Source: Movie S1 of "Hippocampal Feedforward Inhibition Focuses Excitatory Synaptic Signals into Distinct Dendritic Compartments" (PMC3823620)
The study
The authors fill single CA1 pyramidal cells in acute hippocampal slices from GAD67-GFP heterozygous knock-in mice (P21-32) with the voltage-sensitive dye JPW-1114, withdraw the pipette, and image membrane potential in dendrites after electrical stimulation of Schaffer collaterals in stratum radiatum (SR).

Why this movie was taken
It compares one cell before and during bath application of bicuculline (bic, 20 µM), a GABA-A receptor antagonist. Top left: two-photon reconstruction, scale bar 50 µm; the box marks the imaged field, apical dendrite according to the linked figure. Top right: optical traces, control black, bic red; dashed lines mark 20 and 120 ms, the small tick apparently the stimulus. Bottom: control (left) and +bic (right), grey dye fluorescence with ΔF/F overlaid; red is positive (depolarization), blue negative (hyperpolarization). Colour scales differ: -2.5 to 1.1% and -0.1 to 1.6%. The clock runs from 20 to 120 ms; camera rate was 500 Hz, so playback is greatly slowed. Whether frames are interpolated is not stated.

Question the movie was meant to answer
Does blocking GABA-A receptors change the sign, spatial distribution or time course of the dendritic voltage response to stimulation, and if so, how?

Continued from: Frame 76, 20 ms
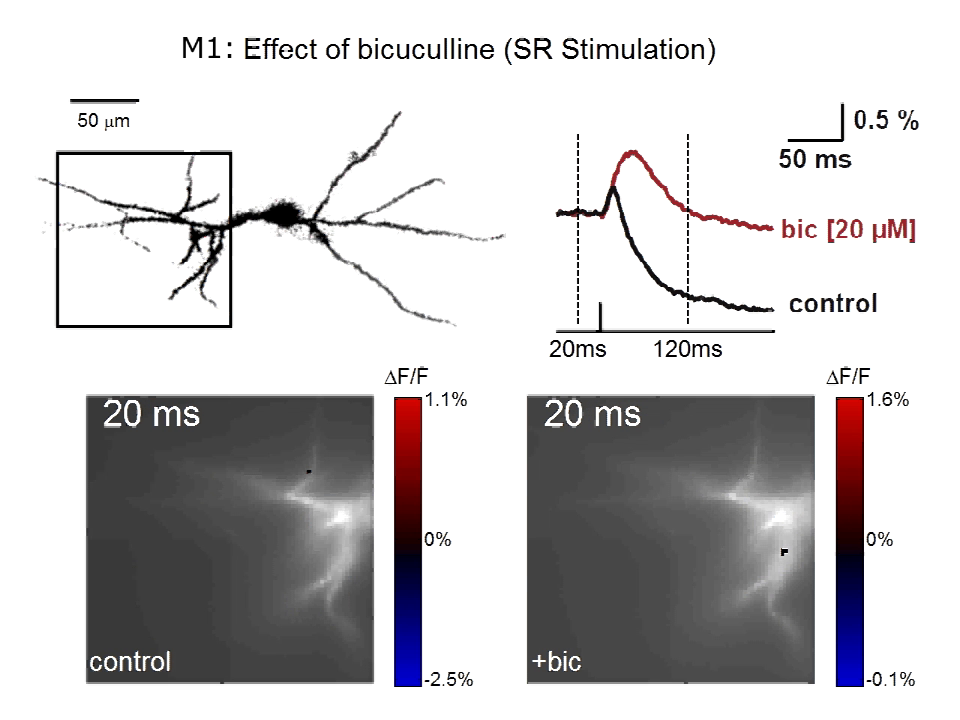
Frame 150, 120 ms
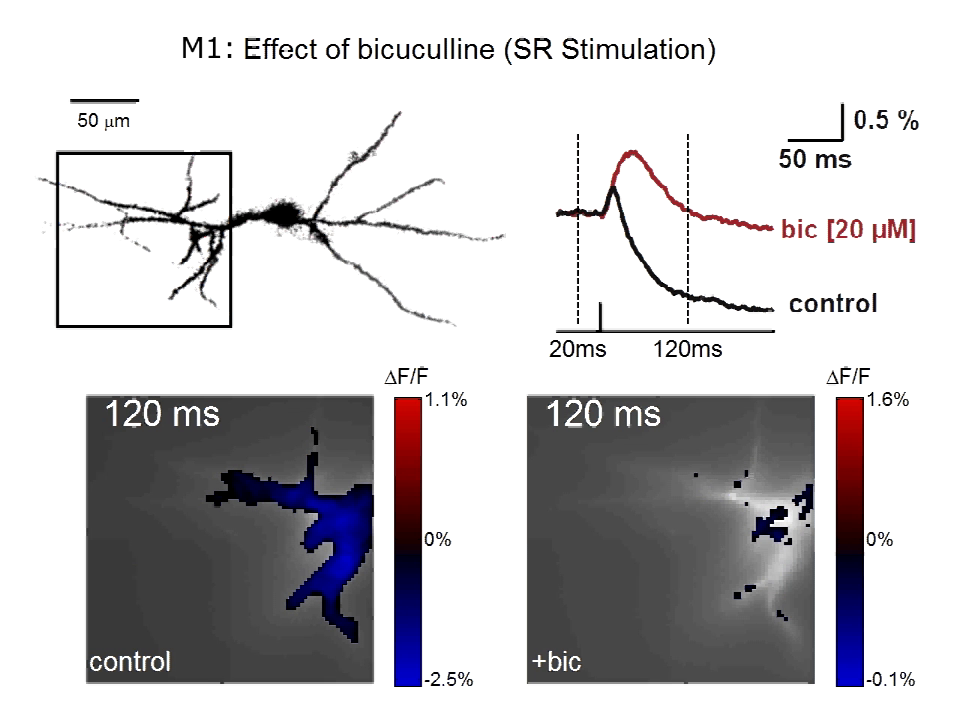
The replay ends in the same state as the first pass: GABA-A inhibition probably holds the control dendrite below rest, while under bicuculline it has returned to about baseline. The branches show the same pattern at 120 ms, with almost continuous negative signal in control and only scattered, very weak negative patches in the drug. This is the same recording, so it is not a second trial.

The sizes are informative. On the averaged traces, the control EPSP peaks near 0.35% ΔF/F, against about 0.85% with bicuculline, yet control then falls to about -1.1% by 120 ms. At the distal branch point the two peaks are closer, about 0.9% for a single sample in control and about 1.0% held for many milliseconds with bicuculline, so losing inhibition there mainly prolongs the EPSP. The extra depolarization shows most clearly in the proximal trunk and obliques, where control showed little.

If the late fall is mostly voltage carried by GABA-A channels, the chloride reversal potential lies below this cell's rest, which is not given; how far cannot be told, because ΔF/F is not calibrated in millivolts and potassium current may add to it. The signal is weaker distally, but unequal dye loading and background could produce that too, so it need not mean weaker inhibition.

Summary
Schaffer collaterals excite the CA1 apical dendrite directly and also recruit interneurons, whose GABA-A receptors oppose that excitation. Both conditions stay at rest until the shock at about 40 ms. By 52 ms an EPSP depolarizes the distal trunk and side-branch base in both. In control it peaks at about 52-54 ms and is gone from the distal trunk by about 60-62 ms. Hyperpolarization then appears in the proximal trunk and obliques at 62-64 ms, reaches the distal trunk by about 70 ms, and keeps deepening, ever more slowly, to 120 ms. With bicuculline the EPSP keeps growing to about 70 ms, involves the obliques, decays from about 74 ms, and reaches baseline near 120 ms, with only very weak negative patches at the end. GABA-A current, probably chloride entering through channels whose reversal potential lies below rest, therefore most likely ends the EPSP early and then drives the dendrite below rest.

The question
Yes, clearly for this cell: sign, spatial distribution and time course all change. At 58 ms control depolarization is shrinking within the distal trunk, while with bicuculline it extends into the side branch and obliques. At 86 ms the same branches are hyperpolarized in control and depolarized with bicuculline. At 120 ms control is near -1.1% on the averaged trace, while bicuculline is at baseline. The EPSP peak moves from about 52-54 to 70 ms and more than doubles on the averaged traces, from about 0.35% to 0.85%. On the maps the distal branch point peaks at similar values (about 0.9 and 1.0%), so there the drug mainly prolongs the EPSP, whereas the proximal trunk and obliques gain depolarization that control showed little of. The answer is only partial for mechanism and generality: this is one cell, without washout, and maps and traces disagree on small signals because weak ΔF/F goes undrawn. Nothing was recorded from the soma. A second, drug-free cell in the companion movie also shows an apical EPSP followed by hyperpolarization, which supports the control sequence but not the drug effect.

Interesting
1. Depolarization is strongest in the distal trunk (58 ms), but hyperpolarization is strongest proximally (about -1.7% against -0.4% in the distal trunk at 120 ms). Excitatory and inhibitory synapses may be weighted to different regions. Confidence is moderate, since dye loading and background vary. Calibrating each site with somatic voltage steps, or uncaging glutamate and GABA locally, would test it.

2. Control hyperpolarization has not recovered when its trace ends, nearly 160 ms after the shock, although it has flattened. The second cell's apical trace likewise stays below baseline. Slow GABA-A current is enough in principle, since Schaffer-evoked GABA-A currents can decay with a time constant near 280 ms (PMC2814005); GABA-B current may add, and drift is less likely given flat baselines before the shock. Confidence that it lasts is fairly high, but low about its cause. No-stimulus trials, longer recordings and a GABA-B antagonist such as CGP55845 would separate these.

3. The traces share an onset 3-4 ms after the shock and diverge roughly 10-12 ms after it. This allows time for disynaptic inhibition, but does not exclude direct interneuron activation: in CA1 slices, radiatum-evoked GABA-A currents started about 4-8 ms after the stimulus, with no significant difference in latency whether or not AMPA receptors were blocked (PMC2814005). Confidence is moderate. Blocking AMPA and NMDA receptors would leave only directly evoked inhibition, and paired electrical recordings would time it.

